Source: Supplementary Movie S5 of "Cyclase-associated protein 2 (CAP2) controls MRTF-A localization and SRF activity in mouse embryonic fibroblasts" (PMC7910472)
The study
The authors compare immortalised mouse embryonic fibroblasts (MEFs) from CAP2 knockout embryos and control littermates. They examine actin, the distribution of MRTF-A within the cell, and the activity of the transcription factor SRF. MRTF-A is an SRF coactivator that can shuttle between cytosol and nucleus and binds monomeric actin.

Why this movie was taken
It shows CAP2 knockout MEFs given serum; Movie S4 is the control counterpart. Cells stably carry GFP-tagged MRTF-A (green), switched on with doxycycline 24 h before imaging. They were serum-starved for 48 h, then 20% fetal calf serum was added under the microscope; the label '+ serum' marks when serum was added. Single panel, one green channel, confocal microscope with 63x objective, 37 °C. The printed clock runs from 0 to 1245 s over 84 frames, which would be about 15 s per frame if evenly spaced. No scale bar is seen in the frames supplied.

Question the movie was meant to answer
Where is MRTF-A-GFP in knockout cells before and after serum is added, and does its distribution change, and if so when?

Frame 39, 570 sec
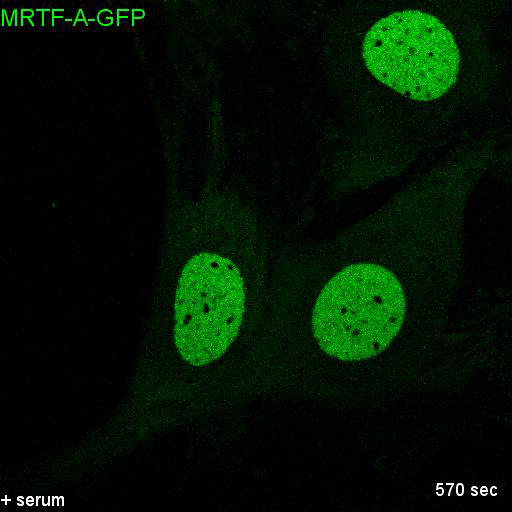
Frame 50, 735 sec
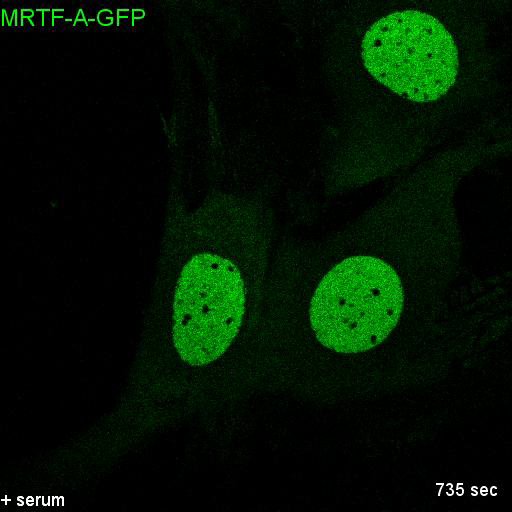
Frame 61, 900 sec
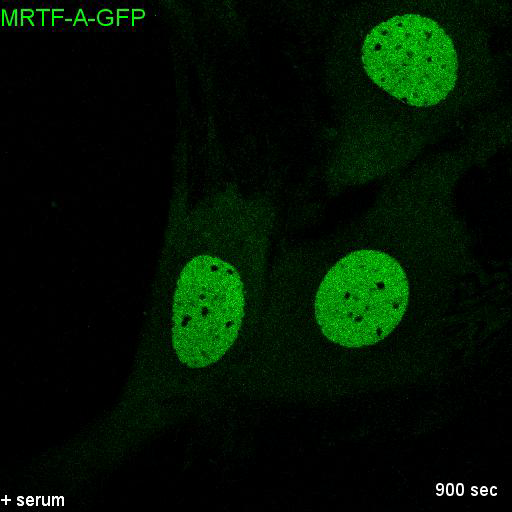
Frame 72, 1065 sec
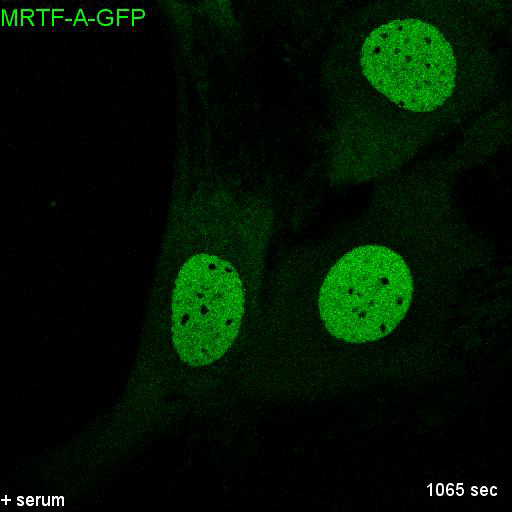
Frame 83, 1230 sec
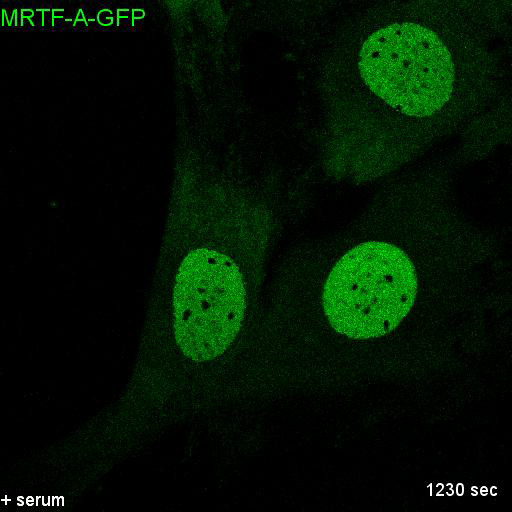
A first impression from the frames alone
The last nucleus to fill is the only one that does not lose MRTF-A, and the rank order reverses. Seen: the upper nucleus levels off first, at about 570-600 s, and declines most. The left follows from about 700 s. The right-hand nucleus is still gaining when the upper has turned, then holds level to 1245 s. The cell order (upper, left, right) is the same in every interval, so the nucleus that starts dimmest ends brightest, while cytoplasm brightens in the two losing cells. Known: serum depletes actin monomer and frees MRTF-A, and monomer recovery favours export. Inference: either all cells run the same rise-and-relax programme with different time constants, or the right-hand cell has a different late state, such as less monomer recovery or more nuclear retention. Uniform bleaching cannot give opposite trends. This divergence is not evidently caused by CAP2 loss, since some control cells also relax late.

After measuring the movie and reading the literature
Neighbouring cells diverge after serum loads their nuclei
After serum drives the gene regulator MRTF-A into the nuclei of three neighbouring mouse cells, two of the three nuclei lose 18-28% of their signal within minutes, while the slowest-filling one stays almost level and ends up the brightest.

What cannot be tested comes first: there is one optical section, one GFP channel, three knockout cells and no actin reporter or export inhibitor. The cause is therefore inferred.

Serum lowers the monomeric actin that keeps MRTF-A in the cytoplasm, and the factor enters the nucleus (established). This movie runs well past the six minutes the authors analysed, and the late part is informative. All three nuclei fill, then part. The upper peaks near 570 s and loses 28%; the left peaks near 675 s and loses 18%; the right stays within 1.3% of its peak and overtakes the upper at 915 s. So 2 of 3 decline and 1 of 3 does not, within this recording; right dips slightly in the last three minutes. The order is not fully reversed: it ends right, upper, left.

Is this movement out of the nucleus? In the upper cell, probably. Its cytoplasm brightens on all four sides, and its territory total changes by only 3% while the nucleus loses about a quarter. In the left cell the evidence is weaker, because only one side brightens. Nuclear areas do not shrink and field brightness is steady, which argues against bleaching. The texture of the upper nucleus drifts, so focus or tilt may contribute.

Is the right cell different, or just slow? I first concluded different; a freer test weakened that. A stretched copy of the upper curve fits left well. For right, fitting the early part predicts too much loss (127, near-best range 121-138, against 142), but a 1.86-fold stretch of the whole trace comes close, with a poorer fit. Left and right fill at similar rates yet part, which favours separate timing, but that is one pair of cells.

The control movie also diverges: 2 of 4 measured nuclei fall (about 10% and 5%) and 2 of 4 still rise. CAP2 loss is thus not needed for divergence. The control also counts against simple rules: the earliest nucleus to reach 90% peaks late, the stretch test misses 3 of 4, and N/C falls even in one brightening nucleus.

The paper plots latency and fixed-time categories only; Figs 2-4 and S4 contain no such trace. The nearest study opened, in stretched myoblasts, already shows cells that gain or expel MRTF-A and transient accumulation. What remains new is a finely timed serum example in seven nuclei. It is real and unreported by the authors, but modest, and its mechanism is open.

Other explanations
1. Same programme, slower in right (30%, counted above). For: right fills slowest and begins to fall after about 1065 s; a 1.86-fold stretch comes near its end value. Against: higher residual, and the early part of the trace prefers about 1.5-fold. In S4 the same stretch fitted to 700 s misses 3 of 4 nuclei clearly (dim-left 28 predicted, 35 seen; the two bright ones 141 and 120 predicted, 201 and 157 seen) and is close for 1 of 4 (dim-right 37, 40). So the stretch rule is not general, which also means left's good fit is one case.
2. Focus, tilt or thickness change (20%). For: upper nuclear texture drifts (correlation with 570 s falls to 0.71; left 0.85; right 0.91); focus jumps at serum; left's one-sided and right's mixed cytoplasmic changes. Against: nuclear areas do not shrink, 80th-percentile intensity falls 27% (upper) and 16% (left), and the upper territory total is nearly conserved.
3. Bleaching or degradation (5%). Against: field and territory totals are steady.
4. Expression level alone (5%). Pre-serum cytoplasm is 54, 40, 43; left and right are similar but diverge. In S4 dim nuclei fall and bright ones rise, opposite to the bright upper cell here.

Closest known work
PMC6438519 (opened), nearest: single-cell MRTF-A-GFP in myoblasts; some cells accumulate while others expel it, and stretch causes transient nuclear accumulation that tracks F/G-actin. Same: divergent cells, rise then fall. Differs: stretch, not serum; images every 5-10 min.
PMC4963197 (opened): localisation is set mainly by Crm1 export helped by G-actin; after serum MRTF-A phosphorylation lasts 6-8 h in NIH3T3, mirroring nuclear retention. Differs: population data; here a partial loss starts within about 10 min, with nuclei still dominant (N/C about 4 or more).
PMC8831594 (opened): no comparable traces in the passages read.
Left as new: 15-s traces showing neighbouring cells parting during the first 20 min of serum (3 KO nuclei, 4 control nuclei). Searches were limited to open papers.

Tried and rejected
Fixed-window segmentation gave a false late cytoplasmic rise for right. 'Full rank reversal' rejected. My first claim that time-stretching fails for right (shift fixed) is withdrawn as too strong after a check. The rule 'faster filling, earlier and larger loss' fits 3 of 3 here but not cleanly in S4: dim-left reaches 90% first (375 s) yet peaks late (930 s) and loses least of the fallers; the rule is also partly circular. 'Only one cell keeps MRTF-A' depends on the measure: by nuclear mean 4 of 7 nuclei lose 5% or more, but N/C falls in 6 of 7, right by 6% and the S4 bottom cell from 4.95 to 3.88 while its nucleus brightens. S4 bottom nucleus and ring rise together (r 0.99), suggesting a thickness or focus change. S4 top has 7% of pixels near saturation, so its rise is underestimated. S4 ring values may include neighbours. Pre-serum brightness fails as a predictor. The background spot was too noisy as a bleaching reference.

